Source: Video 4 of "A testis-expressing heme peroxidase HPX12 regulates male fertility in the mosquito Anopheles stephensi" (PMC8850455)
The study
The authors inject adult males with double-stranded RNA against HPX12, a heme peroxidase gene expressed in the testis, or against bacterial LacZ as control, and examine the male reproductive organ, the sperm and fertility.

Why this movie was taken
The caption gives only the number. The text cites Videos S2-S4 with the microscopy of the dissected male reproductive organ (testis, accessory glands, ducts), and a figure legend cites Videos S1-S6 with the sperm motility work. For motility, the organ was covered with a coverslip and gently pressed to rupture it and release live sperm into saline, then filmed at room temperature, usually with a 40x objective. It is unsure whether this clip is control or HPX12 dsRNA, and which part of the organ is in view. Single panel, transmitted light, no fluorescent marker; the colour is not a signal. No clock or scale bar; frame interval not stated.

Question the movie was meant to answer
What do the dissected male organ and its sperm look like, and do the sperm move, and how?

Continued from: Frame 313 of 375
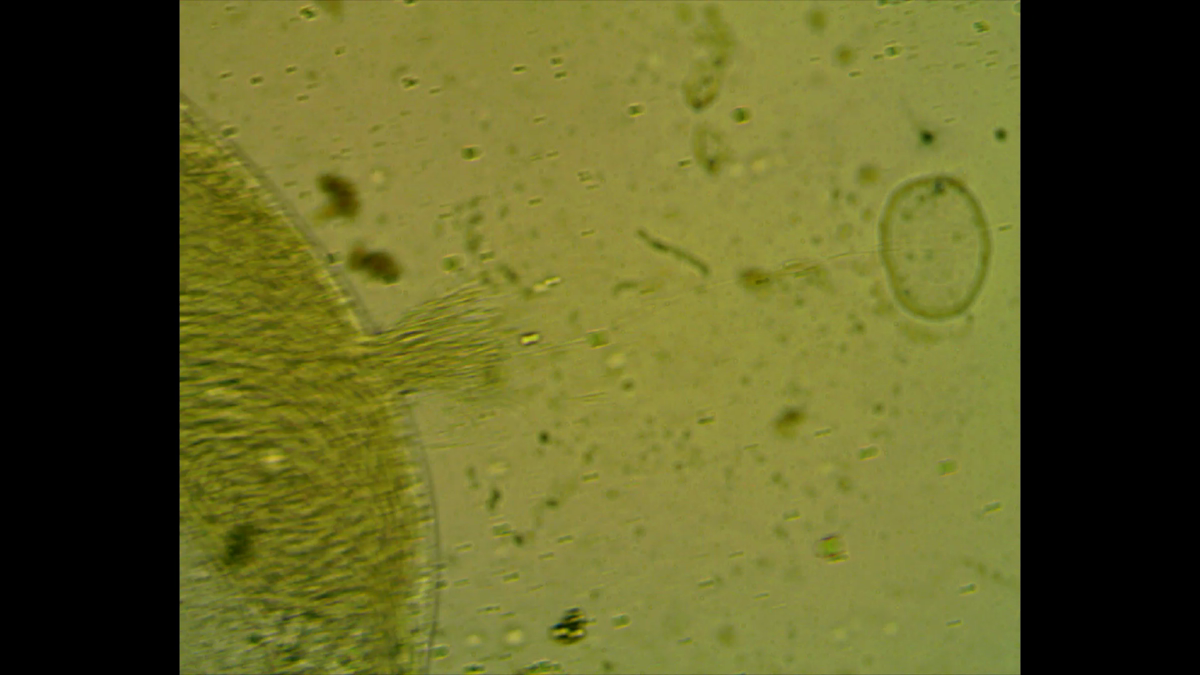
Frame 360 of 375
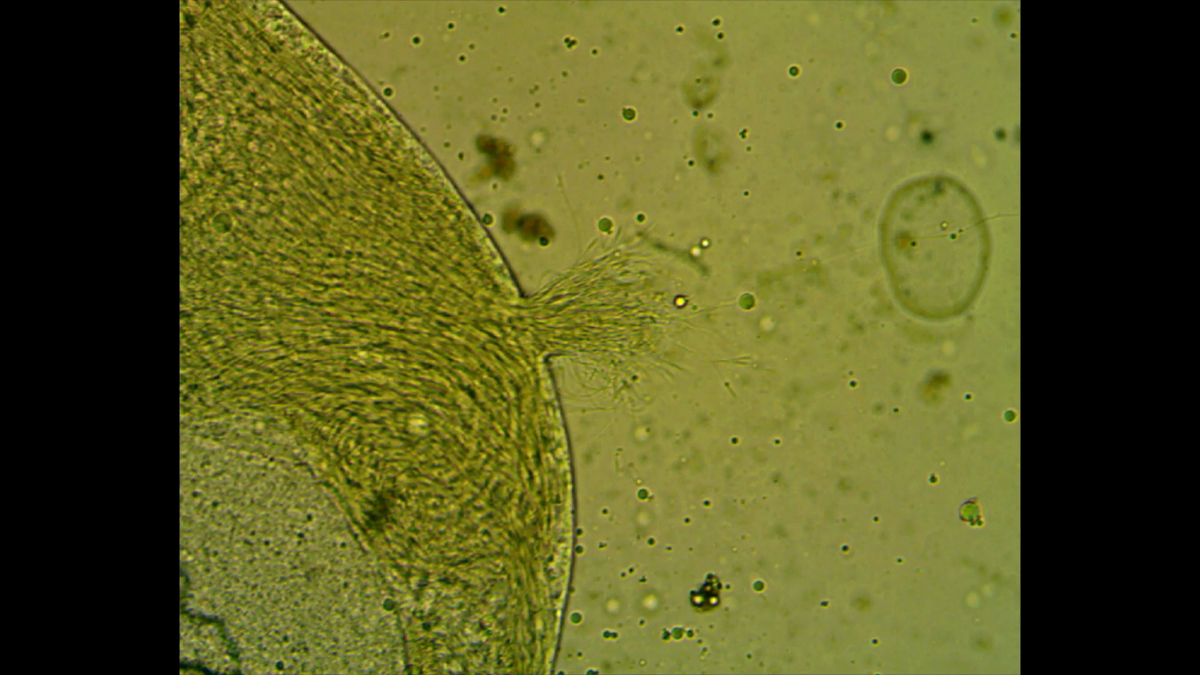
The sperm stay anchored at the breach while the operator follows the far-reaching thread out into the saline and then returns. The excursion works as a search for escaped sperm: the newly exposed fluid holds droplets and the thread, but no recognisable swimming or dispersed sperm in the planes in focus. Few sperm, if any, have travelled that way.

On return, the tuft has the same reach, its tip droplet keeps its distance from the opening, and the bundles curve round the same pale spot. The loops beneath the tuft, the bent filament above it and the paired tips also reappear in their former arrangement, which argues against sustained strong beating, though not weak twitching.

The thread still separates into two fine strands far out, favouring joined sperm or drawn-out secretion. Normal quiescence, damage and impaired motility remain unresolved, as does the treatment.

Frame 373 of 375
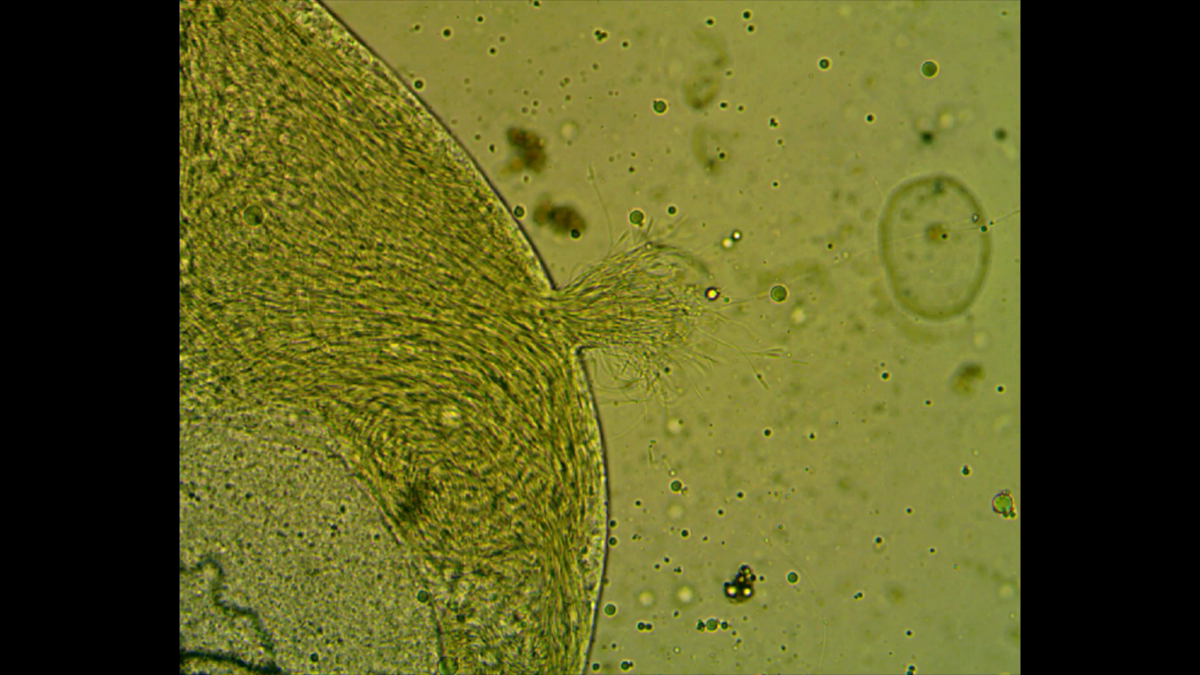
The sperm end the movie as they began it, packed behind the breach with a tuft outside that neither swims off nor grows. The operator's last small shift carries the sheath, tuft, pale spot and larger droplets together and then slows. The tip droplet keeps its distance from the opening, and the paired tips and converging bundles keep their arrangement. In the slower final stretch no wave passes along the packed bundles or the splayed flagella. One of two small droplets beside the tuft changes position slightly around its partner, probably by Brownian motion, so the saline there is fluid although the sperm are not visibly stirring it.

The wavy strand and the thicker one return across the granular zone, fitting tracheae, though without proving it.

Overall, this male had made abundant, aligned, elongated sperm, but the movie shows no progressive motility or sustained strong beating. Sperm awaiting activation, damage and impaired motility remain possible, and stillness alone cannot identify HPX12 silencing.

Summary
Male mosquitoes make sperm in testicular cysts, where germ cells elongate into flagellated threads; in *Anopheles* the cysts then release mature sperm into a reservoir within the testis (PMC1570359). Dynein-driven axonemes can propel them. In this opened organ, probably testis or its sperm reservoir, abundant elongated sperm lie in aligned bundles that converge on a narrow breach and curve round a pale spot (frame 1). A splayed tuft had already emerged, probably under coverslip pressure.

Outflow had stalled from the start, probably because entangled flagella plugged the gap as pressure equalised. From frame 1 to 373 the breach, the droplet at the tuft's tip and the pale spot keep the same spacing. Handling (around frames 45-79 and 276-373) moves organ, tuft and droplets together without visibly dislodging sperm, and refocusing (about frames 141-157) changes only which filaments are sharp. While position and depth then hold steady, to about frame 265, small droplets wander, probably by Brownian motion with at most a weak drift, yet splayed flagella keep their courses. Sperm production and alignment are therefore evident, but active propulsion is not.

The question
The movie answers partly. It clearly shows appearance: a thin sheath with a pale lining, densely aligned sperm, and separate filaments in the tuft (frames 1, 70, 373). A granular zone beside the sperm may be accessory gland.

For motility, no swimming or visible beating is seen. The best evidence is frames 157-265, when tuft and loose filaments change no more than imaging flicker, supported by the same arrangement after handling (301, 360, 373). In Video 3 of the same paper, loosened flagella visibly change their curves over a similar number of frames, so movement of that kind would have shown here; the treatment in both clips is unknown. Very small or very fast twitching cannot be excluded. Few if any sperm are free to be tested, so quiescence, damage, sticking to the glass and impairment cannot be separated, nor control from HPX12 silencing.

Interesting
First, even slender single flagella outside the sheath stay rigidly in place while nearby small droplets jiggle (frames 157-265). They may be stuck to glass, held taut or stiff. The stillness is sure, its cause is not; adding ATP to permeabilised sperm, or accessory gland extract to intact ones, would test whether the axonemes can still beat.

Second, the tuft stays cohesive through repeated handling, and a fine thread extends from it and divides into two strands far out (clearest at frames 198 and 276). Entanglement or a sticky secretion could hold sperm together. Cohesion is well supported, the thread's identity is not. DNA and tubulin staining would show whether it contains sperm, and whether the short dark rods at some filament ends are sperm heads.

Third, a smooth border separates the sperm, with their lasting swirl, from a granular zone crossed by wavy, dark strands (frames 50, 373). This may be a secretory compartment with tracheae supplying oxygen, or immature germ cells; confidence is moderate for the boundary, low for its identity. Lower-magnification mapping, with nuclear and accessory gland protein staining, would test it.

